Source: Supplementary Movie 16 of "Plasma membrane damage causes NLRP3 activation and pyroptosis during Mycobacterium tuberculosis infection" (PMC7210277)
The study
The authors infect human THP-1 macrophages with Mycobacterium tuberculosis (Mtb) and use live imaging of single cells to study membrane damage, inflammasome activation and cell death.

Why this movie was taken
To compare the cell interior with the membrane next to the glass. THP-1 macrophages express Gal3-mScarlet (magenta; galectin-3 binds sugars exposed when a phagosome ruptures) and mNeonGreen-ALG-2 (green; a calcium-binding protein used as a reporter of plasma membrane damage). Mtb express BFP (blue); the text says an auxotroph strain with working ESX-1 secretion (mc2 6206) was used for TIRF. Four panels show the same field, left to right: Mtb/Gal3 widefield (WF), Mtb/Gal3 TIRF, Mtb/ALG-2 WF, Mtb/ALG-2 TIRF. Widefield shows the cell interior; TIRF detects only about 100 nm above the glass. Magenta and green were computationally unmixed. The printed clock runs from 0.0 to 22.5 min over 50 frames (roughly 30 s apart); how long after infection it starts is not stated. Scale bar 10 µm.

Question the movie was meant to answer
Where and when do the galectin-3 and ALG-2 signals change relative to the bacteria, and which changes are seen at the membrane next to the glass?

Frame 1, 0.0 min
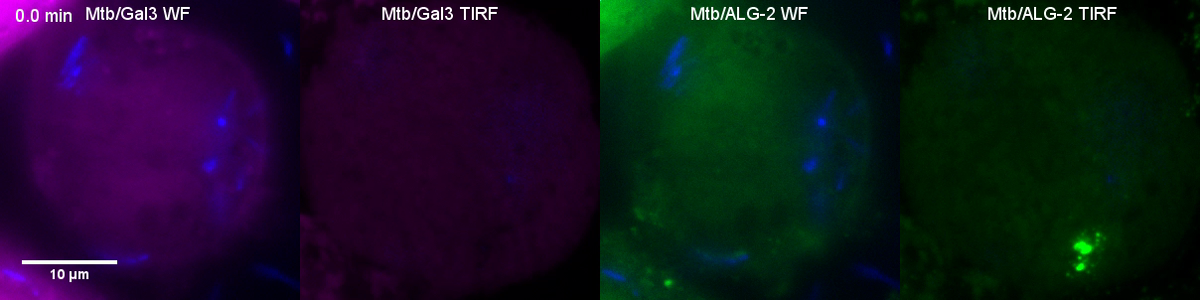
This THP-1 macrophage is holding several Mtb bacilli, and the experiment asks which of its membranes they damage. Phagocytosed bacteria normally sit in membrane-bound phagosomes, whose inner face carries sugars that cytosolic galectin-3 cannot reach. From other work, ESX-1 secretion helps Mtb breach this membrane, and exposed sugars then capture galectin-3. ALG-2 reports a different consequence: calcium entering through a wound makes it bind membrane, where it helps recruit ESCRT-III repair machinery. Calcium leaking from a damaged endolysosome can also recruit it, so the TIRF view is needed to tell whether ALG-2 gathers at the membrane against the glass.

At the start, galectin-3 is diffuse through the cytosol and does not coat any bacillus, so there is no sign of a ruptured phagosome among those in view. The bacilli are clear in widefield but nearly absent in TIRF, placing most of them above the ventral membrane. ALG-2 is also mostly diffuse, yet it already forms a bright patch with satellite puncta at the ventral surface near the cell's edge, a few micrometres from the nearest visible bacilli. Calcium-dependent recruitment to a local plasma membrane wound is the probable reading, although vesicles lying against that membrane could look similar. Its onset precedes the recording, and its link to the bacteria remains open.

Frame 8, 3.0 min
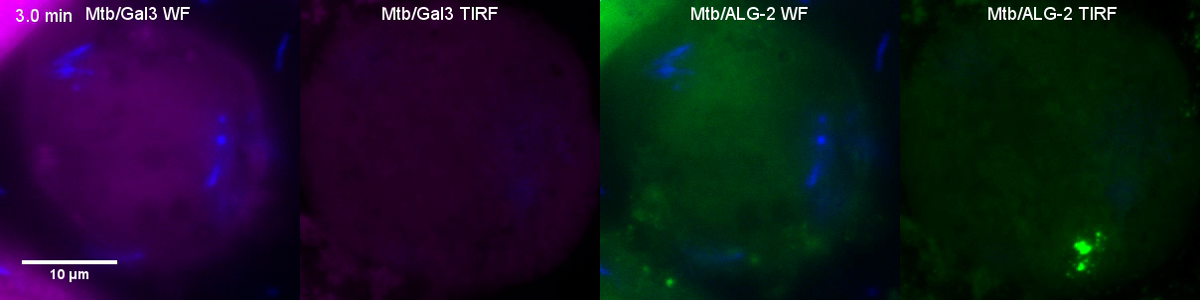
The macrophage keeps ALG-2 concentrated at the same ventral site for the full three minutes, with the bright core and satellite puncta only slightly rearranged. In other cells, small plasma membrane wounds often reseal within seconds to a few minutes. This persistence therefore suggests repeated injury and continuing local calcium entry, or ALG-2 held on slowly clearing repair structures or nearby vesicles; the movie cannot yet separate these. ALG-2 elsewhere in the cytosol stays mostly diffuse, arguing against a cell-wide calcium surge.

Galectin-3 forms no coat on any visible bacillus and no ventral puncta, so detectable phagosome rupture has not accompanied the ALG-2 patch. The bacilli inside the cell shift and pivot only slightly. Mtb has no flagella, so host trafficking and cytoplasmic motion probably move them, whereas bacilli beyond the cell edge change position from frame to frame, as expected of bacteria loose in the medium. No bacillus moves to the patch, leaving its cause unresolved.

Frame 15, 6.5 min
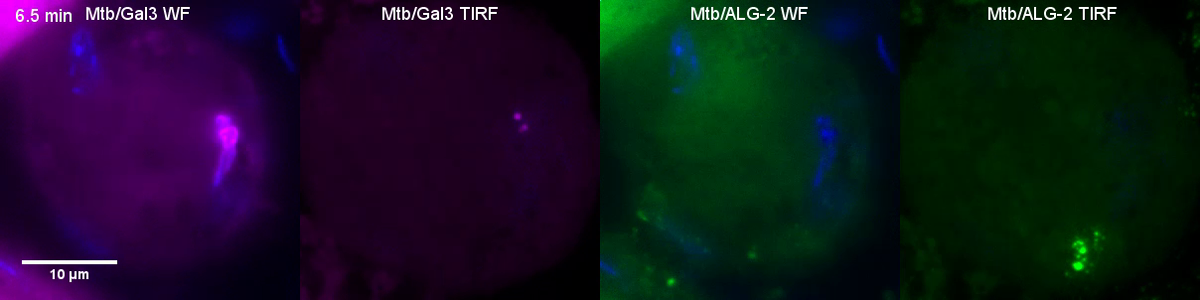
The macrophage's phagosome around the bacilli near its side has now ruptured. Galectin-3 is absent from them at 4.5 min, caps one end at 5.0 min and strongly coats that end by 5.5 min, so cytosolic galectin-3 gained access to lumenal sugars within about a minute. The coat starts strongest as a rounded shell at one end, then brightens along the elongated part by 6.5 min, probably through continued binding or spreading access to exposed glycans. ESX-1-dependent damage is a likely cause, not one tested here. The other internal cluster rearranges but stays uncoated, so rupture is local to one compartment.

Two galectin-3 puncta also appear in TIRF beneath the coated compartment, suggesting that part of its damaged membrane lies close to the glass. ALG-2 shows no clear accumulation there in either view, although brief recruitment could be missed. The older ALG-2 site, over 10 µm from those puncta, is slowly fading: it has broken into more separated puncta and lost about a quarter of its starting signal while cytosolic ALG-2 has not dimmed, as expected if an earlier injury is being cleared. It preceded this rupture, so this rupture cannot have started it.

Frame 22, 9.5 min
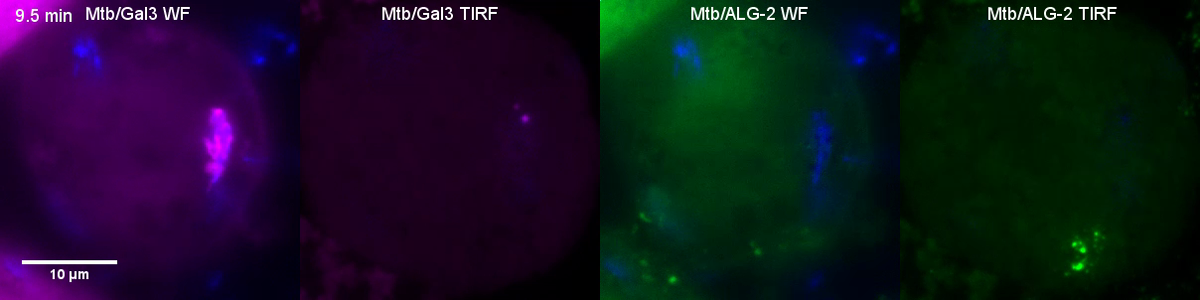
The ruptured phagosome is now losing its compartment shape. Until 7.0 min galectin-3 outlines a rounded shell with a thinner tail along the bacilli. By 8.0 min the shell has lost its bright rim and only a faint outline remains, while a thick, uneven coat reaches down the bacterial bundle and extends side lobes, which then only rearrange slowly. Further tearing and collapse of the membrane onto the bacteria probably exposed more lumenal glycans; the lobes could be folded membrane remnants or adjoining damaged vesicles.

One of the two ventral galectin-3 puncta fades by 8.0 min and is only faint at 9.5 min, while the other persists. That membrane piece may have moved beyond TIRF's reach, so most of the enlarging coat lies deeper in the cell. The second bacterial cluster reorganises without gaining galectin-3, so its compartment remains intact by this measure.

ALG-2 still does not visibly gather at the coat, so this more extensive rupture has so far produced no detectable ALG-2 response here, though 30-second sampling could miss a brief one. Its distant ventral puncta keep fading, to about half their starting signal, so calcium entry at that older site has probably eased or stopped.

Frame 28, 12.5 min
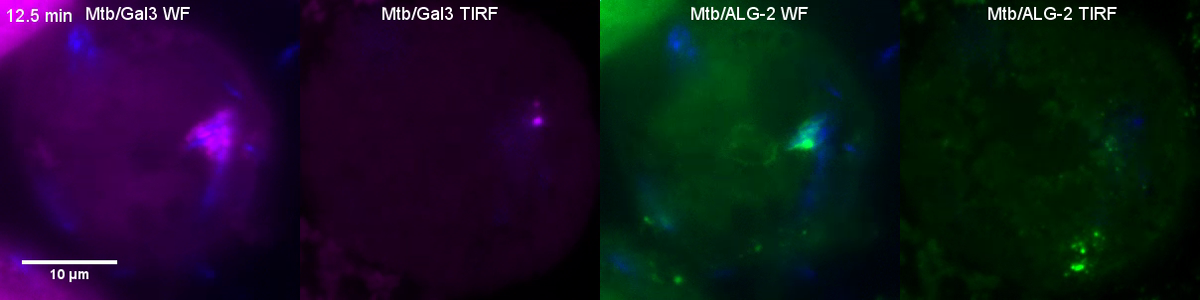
The macrophage now recruits ALG-2 to the ruptured phagosome, about five minutes after galectin-3 first coated it. ALG-2 appears as a faint spot at 10.5 min and grows by 12.5 min into a bright, elongated accumulation on the side facing the cell centre. The galectin-3-coated bundle spreads that way from 11.0 min. Late damage or calcium leakage there could recruit ALG-2 for ESCRT-mediated repair.

Around 11.0 min, small ALG-2 puncta also appear across the ventral side, and faint curved outlines form deeper inside, without matching galectin-3. This suggests a wider calcium rise, since calcium is known to draw ALG-2 to ER exit sites too (PMC10907313); new plasma membrane wounds are an alternative. By 12.5 min, ventral puncta are more evident near the compartment, but most of its ALG-2 lies above TIRF's reach. A galectin-3 punctum in TIRF beside the compartment also enlarges by 12.5 min, the first sign that its membrane is nearing the glass. The old ALG-2 site has faded to well under half its starting signal, and the other bacterial cluster remains uncoated.

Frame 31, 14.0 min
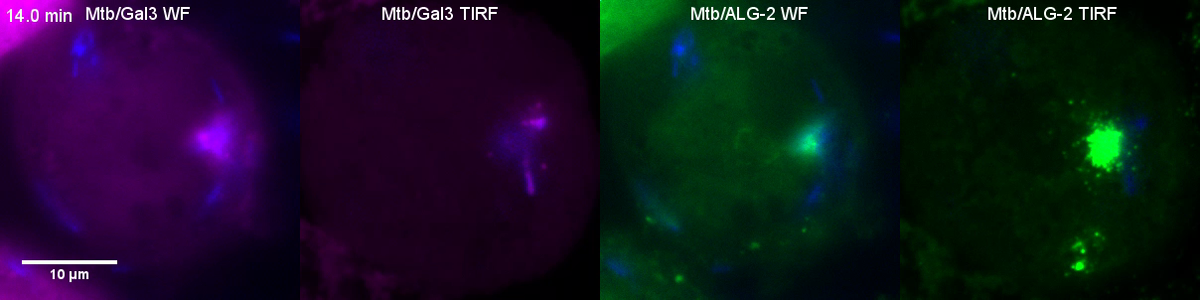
The macrophage now mounts a large ALG-2 response at its ventral membrane, directly beneath the ruptured phagosome. Separate ALG-2 puncta gather there by 13.0 min, crowd together by 13.5 min and merge into a patch about 4 µm wide, ringed by smaller puncta, by 14.0 min.

The ruptured compartment moves toward the glass in the same minute or so. Its widefield coat dims and blurs while the other cluster stays sharp, a hazy BFP signal strengthens in TIRF over the patch, and a galectin-3 spot a few micrometres from the patch centre enlarges by 13.0 min and becomes a short bar by 14.0 min. A rod-shaped galectin-3 signal with BFP also enters TIRF at the patch's edge from 13.5 min. Galectin-3 still forms no matching patch, so most of this ALG-2 is probably on membrane other than the galectin-3-coated one. Calcium entering through plasma membrane damage beneath the arriving compartment is the likeliest reading, probably drawing ALG-2 to many sites for ESCRT-mediated repair; calcium leaking from the compartment just above remains possible. Contact could have caused the damage, but approach and ALG-2 begin too close together to order them.

The older distant site brightens only slightly, and the deeper ALG-2 outlines fade, so this response is mostly local rather than cell-wide.

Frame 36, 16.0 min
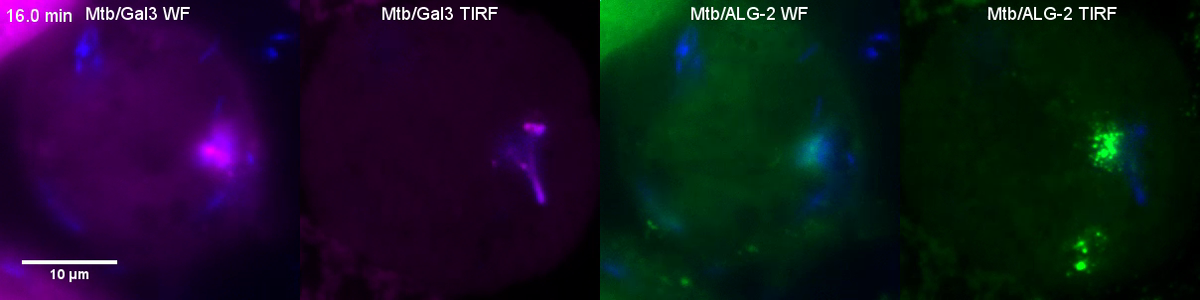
The macrophage's ventral ALG-2 response is now subsiding, probably because calcium entry is falling as the damaged membrane reseals. The patch stays dense until 14.5 min while its outermost puncta thin out. It then contracts from 15.0 min and breaks up into separate puncta by 15.5–16.0 min. Loss from the outside inward fits a shrinking zone of high calcium around a local source, with ALG-2 releasing its targets as calcium drops. ALG-2 around the compartment in widefield also dims. The old ventral puncta barely change, which argues against bleaching, though ALG-2-bearing membrane could instead be shed or internalised. Resealing itself is not visible here.

Galectin-3 stays on the ruptured phagosome, as expected if its glycans remain exposed. In TIRF the galectin-3-coated rod lengthens and brightens as ALG-2 declines, so more of the coated bacilli now lie near the ventral membrane. Their proximity alone therefore does not sustain the ALG-2 response. The other cluster remains uncoated.

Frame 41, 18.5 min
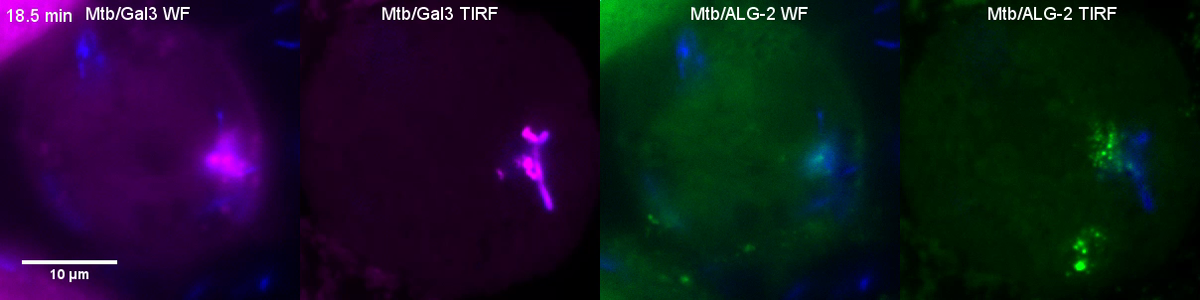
The macrophage is bringing more of its ruptured phagosome to the ventral membrane while the main ALG-2 response there keeps winding down. In TIRF, galectin-3 on the coated rod brightens, most strongly by 18.0–18.5 min, and a hooked end and a middle segment fill in to give a branched outline. BFP also becomes somewhat clearer along these branches, so the bacilli and their damaged membrane have probably moved closer to the glass, where a small descent gives a large gain in TIRF. Further galectin-3 binding may add to it: in widefield the coat also spreads toward the cell edge, where a short bacillus now abuts it.

The first patch's ALG-2 puncta dim and thin out more slowly than before, as expected if calcium entry there has mostly ended and the last repair sites are clearing. From 17.5 min, however, a much fainter trail of ALG-2 appears between these puncta and the rod, and by 18.5 min it includes small puncta at the rod's coated middle segment, though not at its far end. This could be ALG-2 on the compartment coming within TIRF's reach, or weak new damage where coated membrane lies against the plasma membrane. The old puncta persist, and the other cluster is still uncoated.

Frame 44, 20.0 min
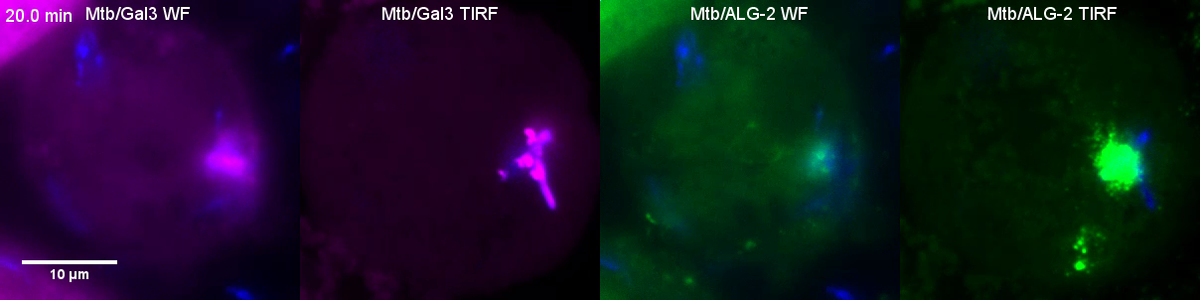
The macrophage is responding to what is probably a second wound in its ventral membrane. The first patch's remaining ALG-2 puncta barely change until 19.0 min, while the faint ALG-2 between them and the rod brightens into small puncta. By 19.5 min a bright cluster forms exactly there, and by 20.0 min it fills a dense patch about 5 µm wide, larger than the first. Its centre lies about 2 µm closer to the bacilli than the fading puncta, and its edge now overlaps the coated middle of the rod, so a fresh calcium source there is likelier than slow clearing of the first. Failed resealing or leakage from the compartment could also contribute.

Faint ALG-2 puncta also appear elsewhere from 19.5 min, in both views, suggesting that a weaker calcium rise spreads beyond the site.

Galectin-3 on the branched coat brightens further in TIRF over the same minute, while the widefield coat barely changes. More coated membrane is therefore probably pressing against the ventral membrane, without a visible further phagosome rupture, and galectin-3 still forms no matching patch. Repeated injury by bacilli now beside the membrane is plausible but unproven. The older distant puncta persist, and the other cluster stays uncoated.

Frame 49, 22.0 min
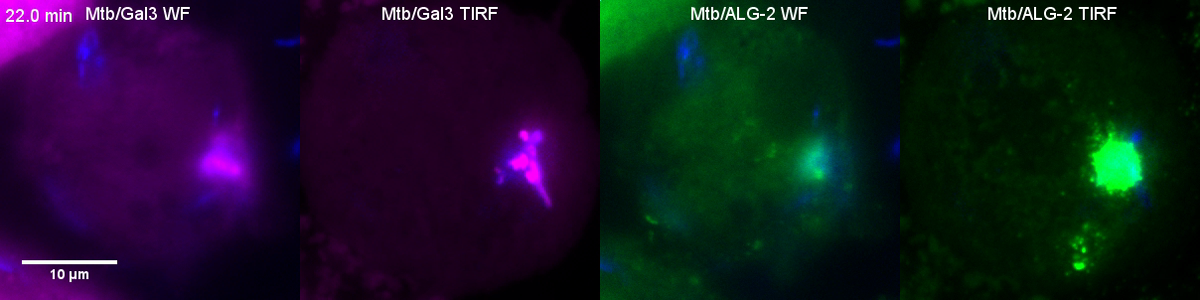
The macrophage's second ventral wound response is now sustained and still growing. The first ALG-2 patch began contracting within about a minute of becoming dense, whereas this one widens from about 5 to nearly 6 µm between 20.0 and 22.0 min, a third more area, as nearby puncta join it. Widefield ALG-2 at the site rises throughout and passes the level of the first episode. Calcium is therefore probably still entering, through a larger wound or repeated injury that repair has not closed. Slow release of ALG-2 from repair membranes could also prolong it, and the TIRF signal is too bright to judge its peak. Small ALG-2 puncta become more evident toward the cell centre and around the old site, consistent with calcium spreading modestly. The cell keeps its diffuse galectin-3 and ALG-2, so it has not lysed.

The ruptured compartment shifts against the glass. In TIRF, galectin-3 fills out its middle segments by 21.5 min, while the rod's far end thins and dims by 22.0 min, probably lifting away. The patch now covers much of the coated middle, but galectin-3 still does not take its shape. The other cluster stays uncoated.

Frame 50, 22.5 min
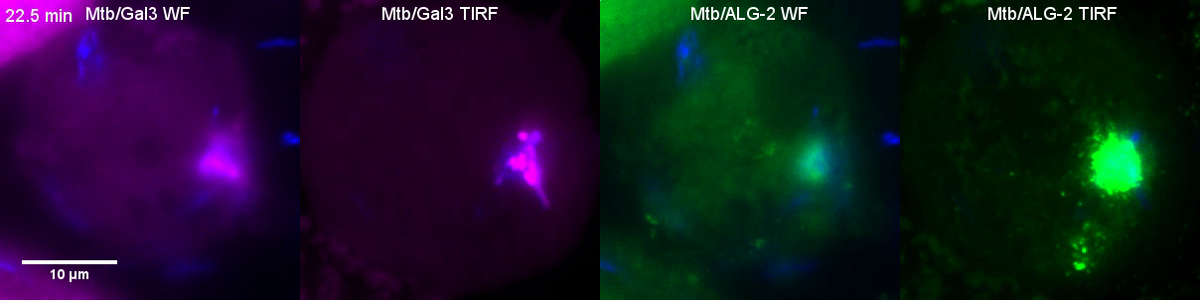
The macrophage ends the recording with its second ventral wound response still active and not yet declining. ALG-2 keeps a dense patch at the ventral membrane, now about 6 µm wide and slightly larger than half a minute earlier, with somewhat more separate puncta on its cell-centre side. Growth of both patch and puncta fits a calcium-rich zone that is still recruiting sites rather than shrinking, although one 30-second step is little to go on. Whether this wound reseals is therefore unknown. The cell retains its diffuse galectin-3 and ALG-2, so it has not lysed.

Galectin-3 still coats the ruptured phagosome. In TIRF its branched part shifts slightly and the rod's far end dims further, without galectin-3 taking the patch's shape. The other cluster remains uncoated.

Across the movie, galectin-3 marked one lasting phagosome rupture, whereas ALG-2 gathered beneath it minutes later in two separate episodes, both while the coated compartment was moving closer to the glass. That order and proximity fit bacterium-associated damage to the plasma membrane after phagosome rupture, but do not prove that one caused the other. The older, distant ALG-2 site fades by more than half before the first episode and remains unexplained.

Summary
The macrophage confines Mtb in phagosomes. Galectin-3 marks a ruptured phagosome by binding exposed lumenal sugars, while ALG-2 marks local calcium rises at membranes, probably where ESCRT repair is needed. At 0.0 min no visible bacillus is coated, but a ventral ALG-2 site of unknown origin already exists away from the bacilli in view; it fades to less than half by 12.5 min. One phagosome ruptures between 4.5 and 5.5 min, and by 8.0 min its rounded galectin-3 shell becomes a thick, uneven coat, probably as the membrane collapses onto the bacilli. ALG-2 appears there faintly only at 10.5 min. From 13.0 min, as the compartment nears the glass, ALG-2 gathers at the ventral membrane beneath it, becoming a dense patch about 4 µm wide by 14.0 min that breaks up by 16.0 min, probably as calcium falls and repair proceeds. Coated bacilli keep moving closer to that membrane. Faint ALG-2 appears beside them from 17.5 min, and a second, larger patch forms there at 19.5–20.0 min and is still growing, to about 6 µm, at 22.5 min. The cell retains diffuse reporters throughout, so it has not lysed.

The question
The movie answers where and when clearly, but the cause only partly. Galectin-3 changes first, around the bacilli and mostly in the cell interior (5.0–9.5 min), with only two puncta in TIRF. ALG-2 follows about five minutes later and is strongest at the ventral membrane beside the same bacilli (14.0 and 20.0–22.5 min), where galectin-3 forms no matching patch. Galectin-3 does enter TIRF, but along the bacilli (13.5 min onward), and the second ALG-2 patch overlaps part of this coat. Rupture and the ventral ALG-2 response are therefore separable in time, and only partly in place. Plasma membrane damage is the likeliest reading. In sister movies from the same study, ALG-2 gathers at Mtb within about two minutes before a membrane-impermeant dye enters the cell (Movie 19), and photodamage to endolysosomes gives galectin-3 puncta without new ALG-2 patches (Movie 25). Calcium leaking from this compartment remains possible, and one cell cannot establish causation.

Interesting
First, the ventral ALG-2 response comes in two episodes; the first subsides within about two minutes, the second keeps growing. This could mean repair followed by renewed injury that repair cannot close. The two episodes are clear; the explanation is moderately likely. Imaging ALG-2 with a calcium reporter, CHMP4B and an impermeant dye, with and without external calcium, would test it.

Second, the distant ALG-2 site lasts throughout without galectin-3 or an obvious bacillus, losing more than half its signal by 12.5 min and then partly recovering as the first ventral episode unfolds. It could be slowly cleared repair membrane, chronic injury or ALG-2-bearing vesicles; the partial recovery suggests it still responds to calcium. I am sure of the time course but unsure of its nature. Photobleaching would show whether ALG-2 still turns over there, and uninfected cells would show whether it needs Mtb.

Third, another bacterial cluster in the same cell stays uncoated for 22.5 min. Phagosomes may differ in age, repair or ESX-1 activity; this is speculative. Following many phagosomes from uptake, with maturation markers and ESX-1 mutants, would test it.

